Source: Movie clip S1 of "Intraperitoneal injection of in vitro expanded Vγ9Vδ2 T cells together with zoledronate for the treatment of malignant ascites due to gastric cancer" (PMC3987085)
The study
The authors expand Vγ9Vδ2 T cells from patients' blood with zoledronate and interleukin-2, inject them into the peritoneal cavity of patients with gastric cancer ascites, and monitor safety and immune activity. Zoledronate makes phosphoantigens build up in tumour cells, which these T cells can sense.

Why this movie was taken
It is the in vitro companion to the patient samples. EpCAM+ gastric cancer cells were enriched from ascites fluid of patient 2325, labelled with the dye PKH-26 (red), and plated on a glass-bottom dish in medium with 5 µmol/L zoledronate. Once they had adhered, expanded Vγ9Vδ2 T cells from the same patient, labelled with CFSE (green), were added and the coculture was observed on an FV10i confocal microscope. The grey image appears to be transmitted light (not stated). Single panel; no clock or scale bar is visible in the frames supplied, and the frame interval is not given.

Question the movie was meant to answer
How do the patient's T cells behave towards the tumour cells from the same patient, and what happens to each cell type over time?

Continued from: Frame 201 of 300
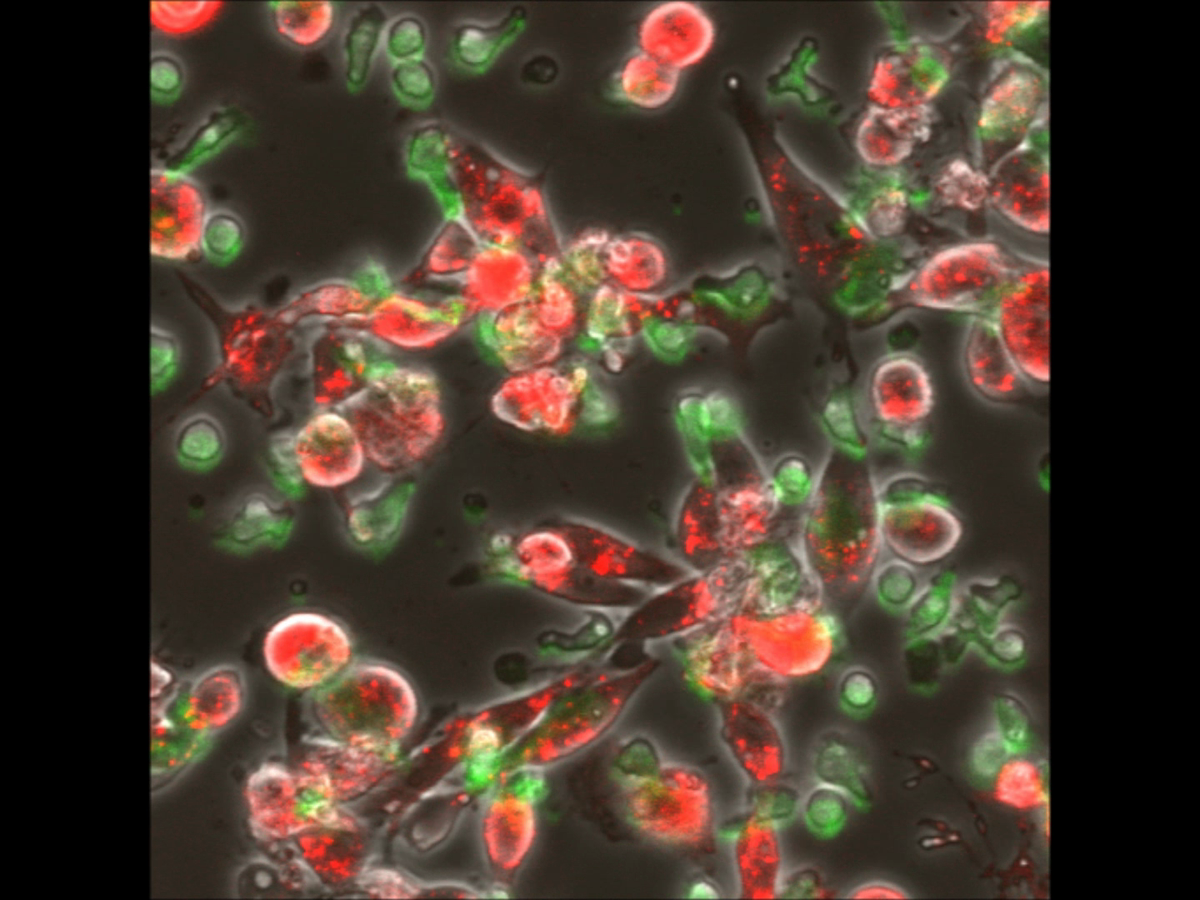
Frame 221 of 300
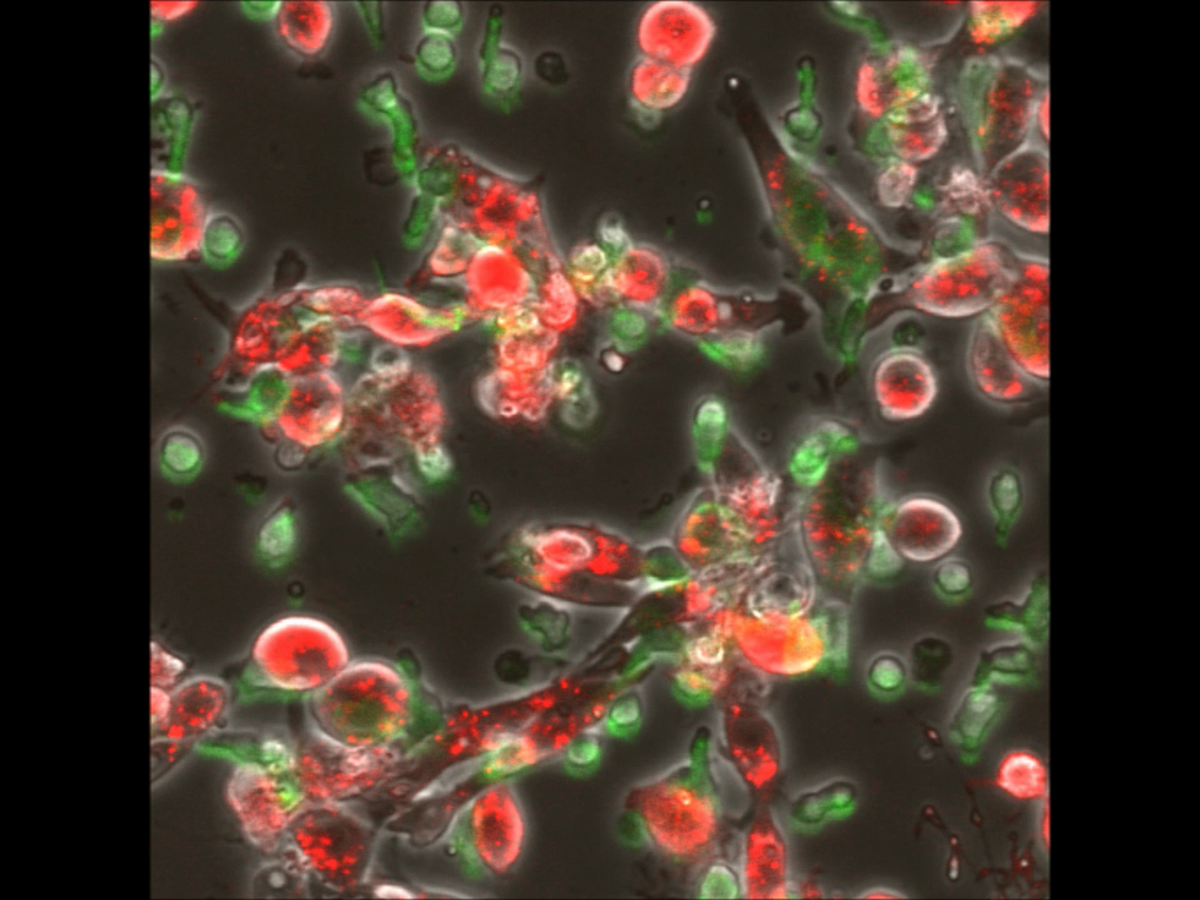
The T cells remain in contact while tumour cells damaged earlier pass from contraction toward disintegration. The upper cluster's frothy cell loses its rounded outline, and its PKH-26 signal is left mostly along one side of a loose granular mass, so its membrane is probably failing. Below that cluster, the crumpled body breaks back into distinct rounded blebs. In the central cluster, CFSE signal clears to expose a large, pale bubble, which could be a swollen membrane bleb. Such ballooning fits secondary necrosis, when dying cells are not cleared.

The ball beside the frothy cell first lengthens under CFSE signal, then rounds again. Its uneven surface lies where T-cell signal overlaps it, and the pale bubble at its lower edge may be a free vesicle that lay below it before, so injury is not shown. To the right of the upper cluster, a spread tumour cell gathers its body into a sphere, leaving a thin process toward its former reach.

The two rounded cells near the right side stay smooth as their T cells reposition, so no injury is confirmed in either.

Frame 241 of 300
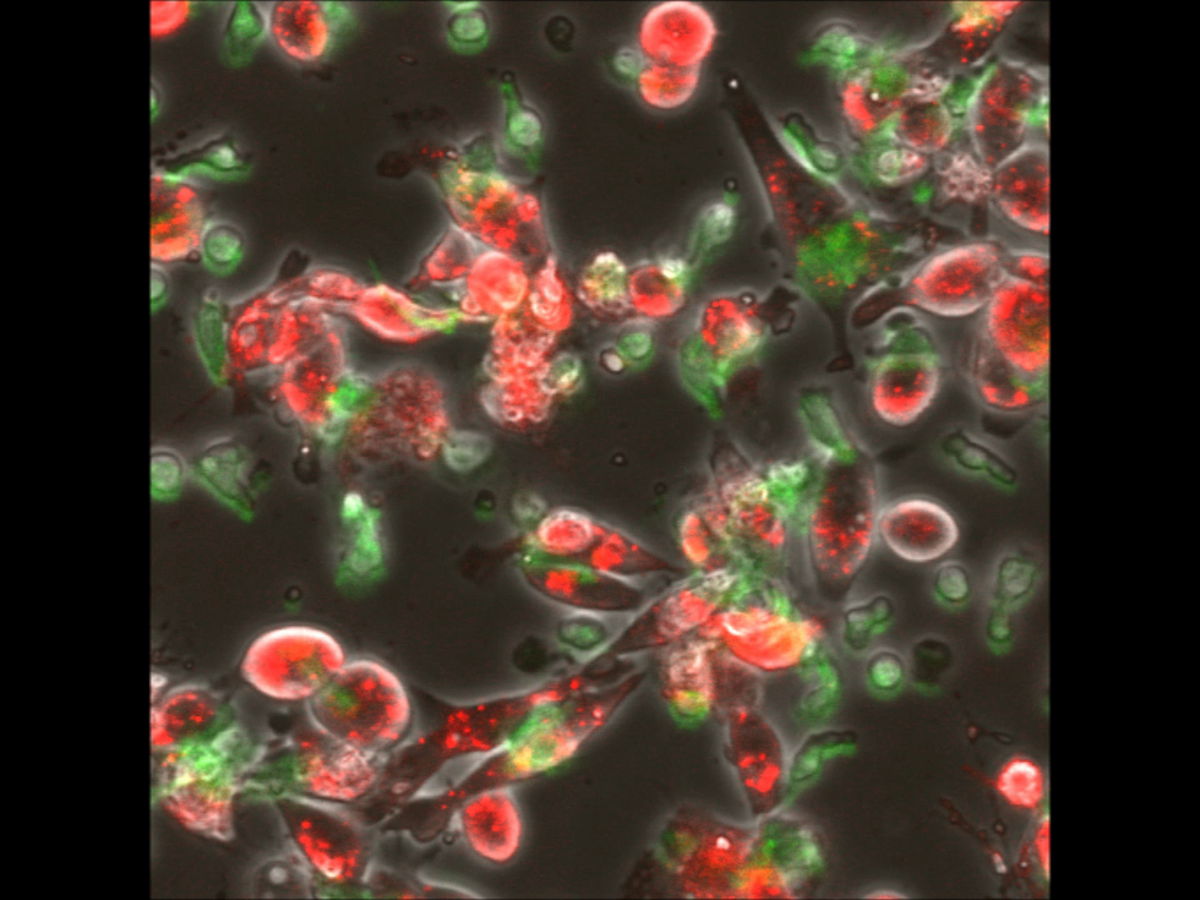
The T cells remain active, and a tumour cell that had long held its shape among them now gives way. At the top of the central cluster, the tall spindle cell, which had kept T cells at its apex and flank for many frames, narrows its long process, and its smooth surface turns granular as T cells press against its side. Loss of adhesion after prolonged contact is clear; early death is possible, but PKH-26 puncta persist at its base. The strongly PKH-26-labelled cell below shows a bright fold along the edge facing the damaged material, yet it also draws out a pointed end, so it is probably still alive. T cells come to cover the pale bubble above it, so whether the bubble has collapsed cannot be told.

The upper cluster's frothy cell loses its remaining refractile bubbles and becomes a granular remnant. A T cell spreads along its edge, then pulls away, so T cells can leave a dead target.

At the top of the upper cluster, the angular cell draws in its corners under T cells, while the sphere to the right becomes uneven and separates from much of its process. Neither is clearly dying. The paired round cells at lower left stay smooth with CFSE at their junction, probably a T cell beneath them. The ball beside the frothy remnant is smooth and elongated again.

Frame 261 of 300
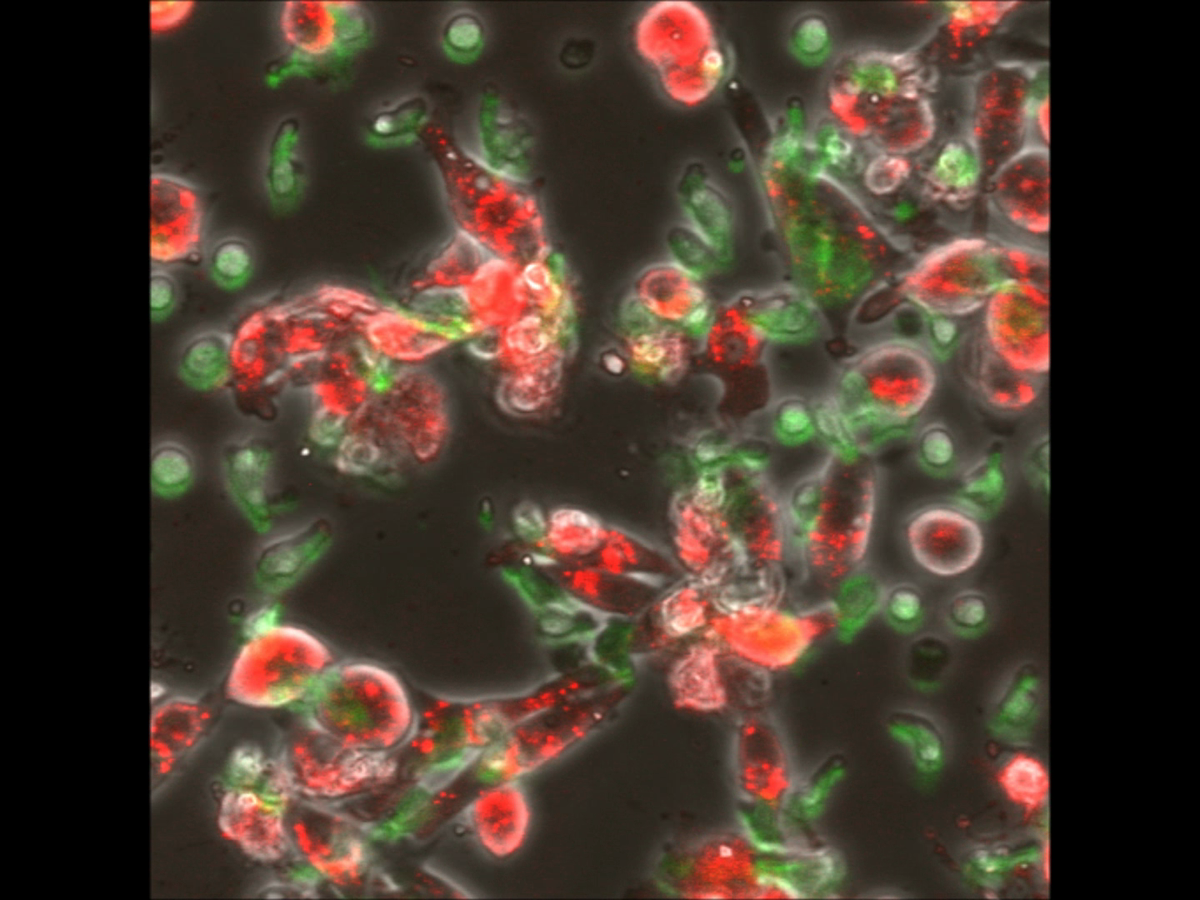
The T cells keep circulating and return even to dead targets, while some tumour cells that had contracted spread again. T cells reposition around the granular remnant of the frothy cell: one spreads under its lower edge, then rounds up there, and another touches it and pulls away. Dead cells may therefore still hold T cells, by adhesion or residual ligand; in other co-cultures killer T cells stay engaged with the dead body after a kill (PMC8410835). The blebbed body nearby collapses into a shorter, crumpled mass, consistent with late apoptosis.

At the top of the upper cluster, the angular cell re-extends its process as T cells shift aside, and the cell to the right puts out a broad foot, so adhesion and actin assembly probably still work in both. The paired round cells at lower left and the two near the right side stay intact despite T cells touching three of them.

In the central cluster, the tall spindle cell's process disappears among T cells, leaving its PKH-26-punctate base as a compact body. The strongly PKH-26-labelled cell is smooth and tapered, and the pale bubble above it is visible again, so T cells had only hidden it. The rough body below remains crumpled after its T cell leaves.

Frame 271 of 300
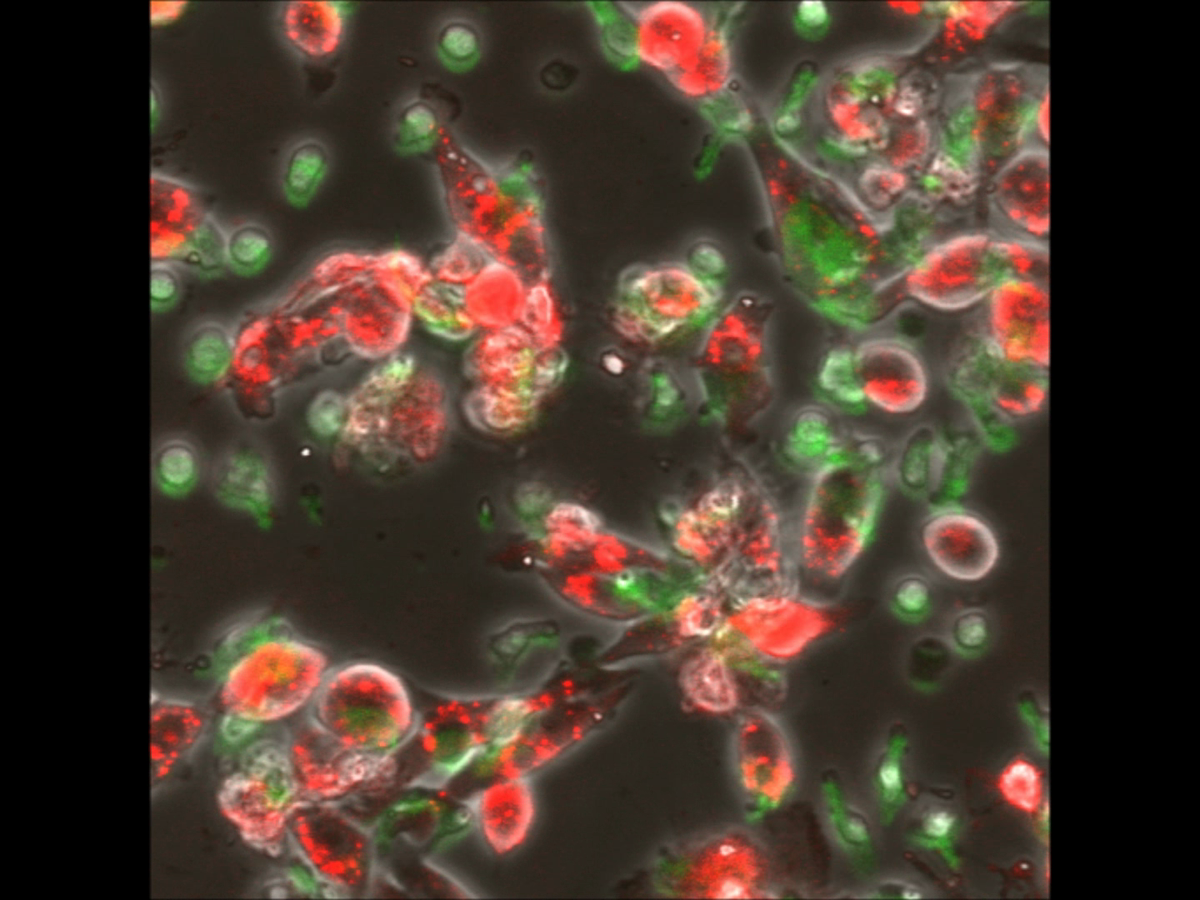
The T cells are turning over on both living and dead targets, and new damage in the central cluster is possible but uncertain. There, T cells leave the top of the compact, PKH-26-punctate tumour cell that had lost its process. Its upper part now blends with the rough material of its crumpled neighbour, while its outer edge and puncta persist, so either new apoptotic damage or debris lying over it would explain the change. The strongly PKH-26-labelled cell stays smooth and pointed as CFSE signal clears from it.

T cells also cover more of the frothy cell's remnant, while the ball beside it rounds again with a smooth edge, another reversible-looking contraction. The body below the upper cluster is lobed once more, with CFSE signal on it; at the upper right, a damaged cell shows more separate pale blebs, as expected of continuing breakdown.

At lower left, the paired cells remain smooth as the T cell signal leaves their junction. Near the lower centre, departing T cells uncover a thin sheet beside the formerly fan-shaped cell, possibly renewed spreading.

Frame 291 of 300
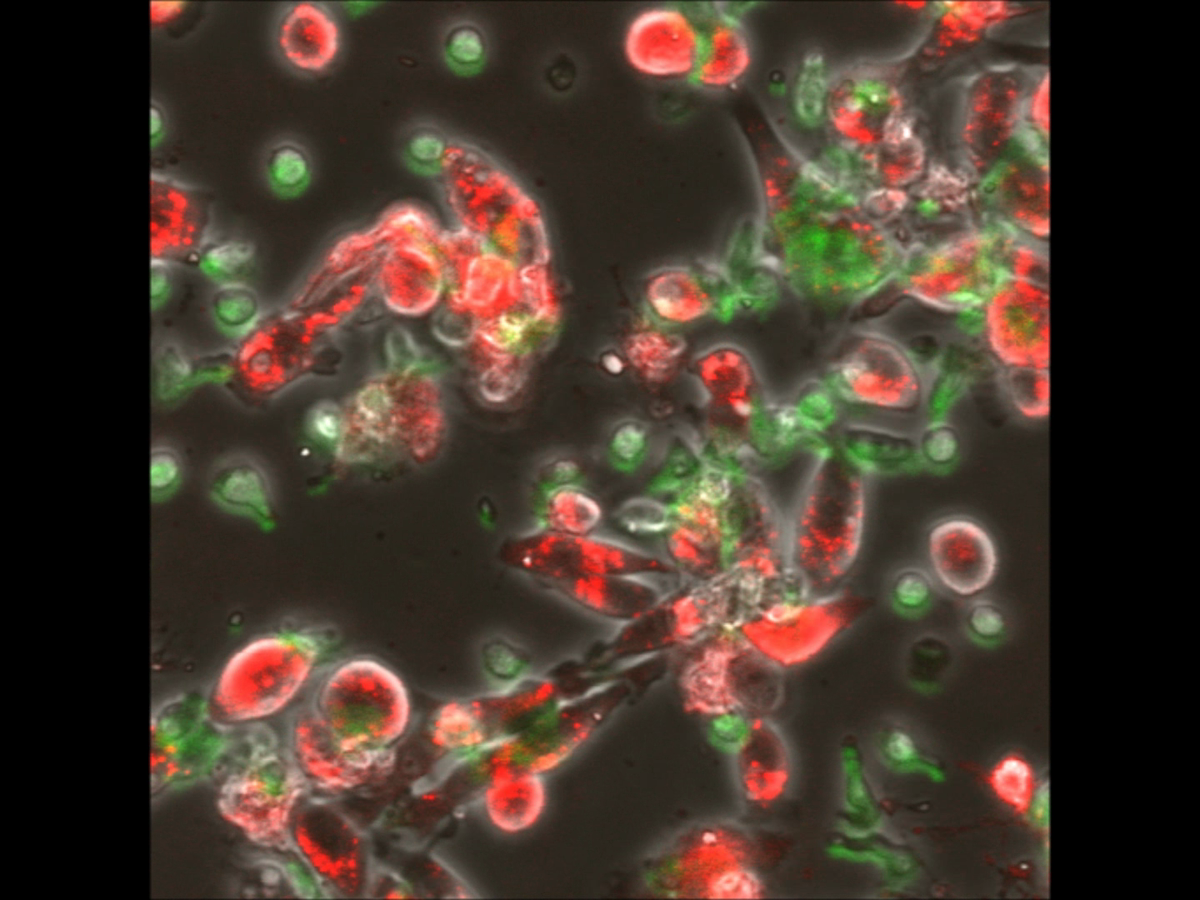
The T cells are still shifting among targets, and several tumour cells they touch lose shape or adhesion. In the upper cluster, a smooth, strongly PKH-26-labelled ball becomes uneven and then folded, probably new injury, although crowding has produced this look before. The angular cell above it withdraws its anchored process and becomes a smooth oval with a T cell still at its tip, so adhesion loss is clear but death is not.

Just to the right, T cells move off a covered tumour cell, exposing a rough body, likely apoptotic debris, beside a compact, smoother one. The cell next to it first extends its foot farther, then pulls it in and shortens, so protrusion did not guarantee stable adhesion.

At the upper right, T cells crowd over the large spread tumour cell as its smooth edge disappears. In the central cluster, they gather on already damaged material, while an oval cell and a two-lobed spindle cell emerge smooth as CFSE signal clears. Contact still has mixed outcomes.

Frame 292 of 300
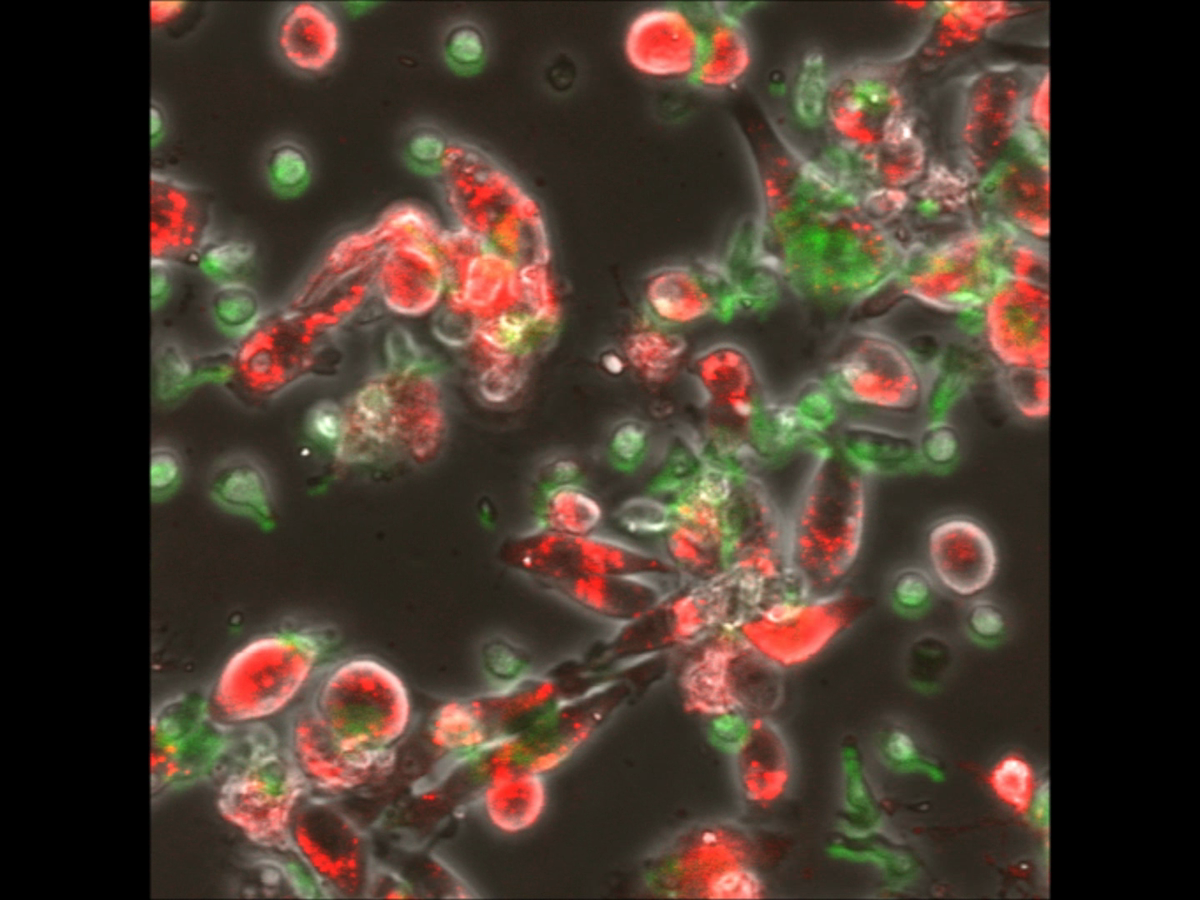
The T cells and tumour cells show no detectable change over this interval. Each T cell keeps its shape and contact, including the one touching the frothy cell's granular remnant, and the folded, strongly PKH-26-labelled cell in the upper cluster is no further contracted or blebbed. Crawling lymphocytes normally alter their outline within tens of seconds, so even the elongated T cells staying fixed suggests that both frames show the same recorded moment, rather than a pause in motility or stable synapses. The match therefore adds no evidence about how long T cells hold their targets, or whether the folded cell is dying or only overlain by neighbours.

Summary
Zoledronate-treated gastric cancer cells should accumulate phosphoantigen, which from other work alters butyrophilins and engages the Vγ9Vδ2 receptor, leading to granule release. The movie shows only the resulting behaviour, in 30 recorded moments each held for ten frames, with no known interval. At frame 1, T cells already crowded tumour cells, some of them knobbly or shrunken. By frame 21, a vacuolated cell in the central cluster had become rough and frothy among T cells. In the upper cluster, a tumour cell packed with T cells since frame 1 heaped into a granular mound by frame 41, was uncovered as a lumpy body at 91, turned frothy by 101 and was a granular remnant by 241. Between these, T cells crawled, changed partners and left many targets intact; several contractions reversed. The area carrying PKH-26 shrank by about a sixth by frame 71 and by a fifth to a quarter by the end, without losing its bright parts, so tumour cells mainly retracted and compacted. CFSE area changed little. At the end, the central cluster held much damaged material, but many tumour cells remained smooth or anchored and most T cells looked intact.

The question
The movie answers this partly. The patient's T cells actively seek, touch, cluster on and leave autologous tumour cells. Some contacted tumour cells lose adhesion, bleb and disintegrate. The best contact-before-damage sequence is the upper-cluster cell covered from frame 1 to about 81, frothy at 101 and a remnant by 241, although it was partly hidden at the start. A tall spindle cell in the central cluster survived T cell contact from frame 41 until it lost its process at 241–261, so contact alone does not predict death. Other targets also survive contact (frames 81, 141, 171, 291) or recover their shape (41, 181, 261). T cells keep moving, with no clear wave of T cell death or division. Killing is likely, but there is no culture without T cells or without zoledronate, and no death marker. Overlapping cells, repeated recorded moments and unknown timing also prevent a kill rate or proof of serial killing, which in other work only a minority of Vγ9Vδ2 cells achieve (PMC10533871).

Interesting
1. Contacted tumour cells round up or retract and then spread again (frames 41, 181, 261). They may be surviving sublethal attack: in other solid-tumour co-cultures, single T cell contacts often cause reversible perforin damage, and several close together are needed to kill (PMC8410835). They may also simply contract reversibly. I am confident of the shape reversal but not its cause. Calcium and caspase reporters, with perforin-deficient T cells, would test it.

2. T cells stay with or revisit dead remnants. A shrivelled cell beside the upper cluster had T-cell signal against it from frame 1 to at least 181, possibly not always the same cell, and the frothy remnant was visited at 241–292. Elsewhere, killer T cells engage dead bodies after a kill (PMC8410835), and phosphoantigen on targets prolongs Vγ9Vδ2 attachment (PMC10533871). Residual ligand or adhesion molecules could thus divert T cells from living targets. The contacts are clear; retention is moderately likely. Tracking dwell times on live and dead targets, with butyrophilin or LFA-1 blockade, would test it.

3. CFSE signal becomes broad within the outline of the large spread tumour cell at the upper right (frames 141, 221, 292), while its PKH-26 puncta remain. T cells lying above or beneath it are the simplest explanation; engulfment or dye transfer is possible but uncertain. Confocal z-stacks with a T cell membrane marker, plus a genetically encoded T cell reporter, would distinguish these.

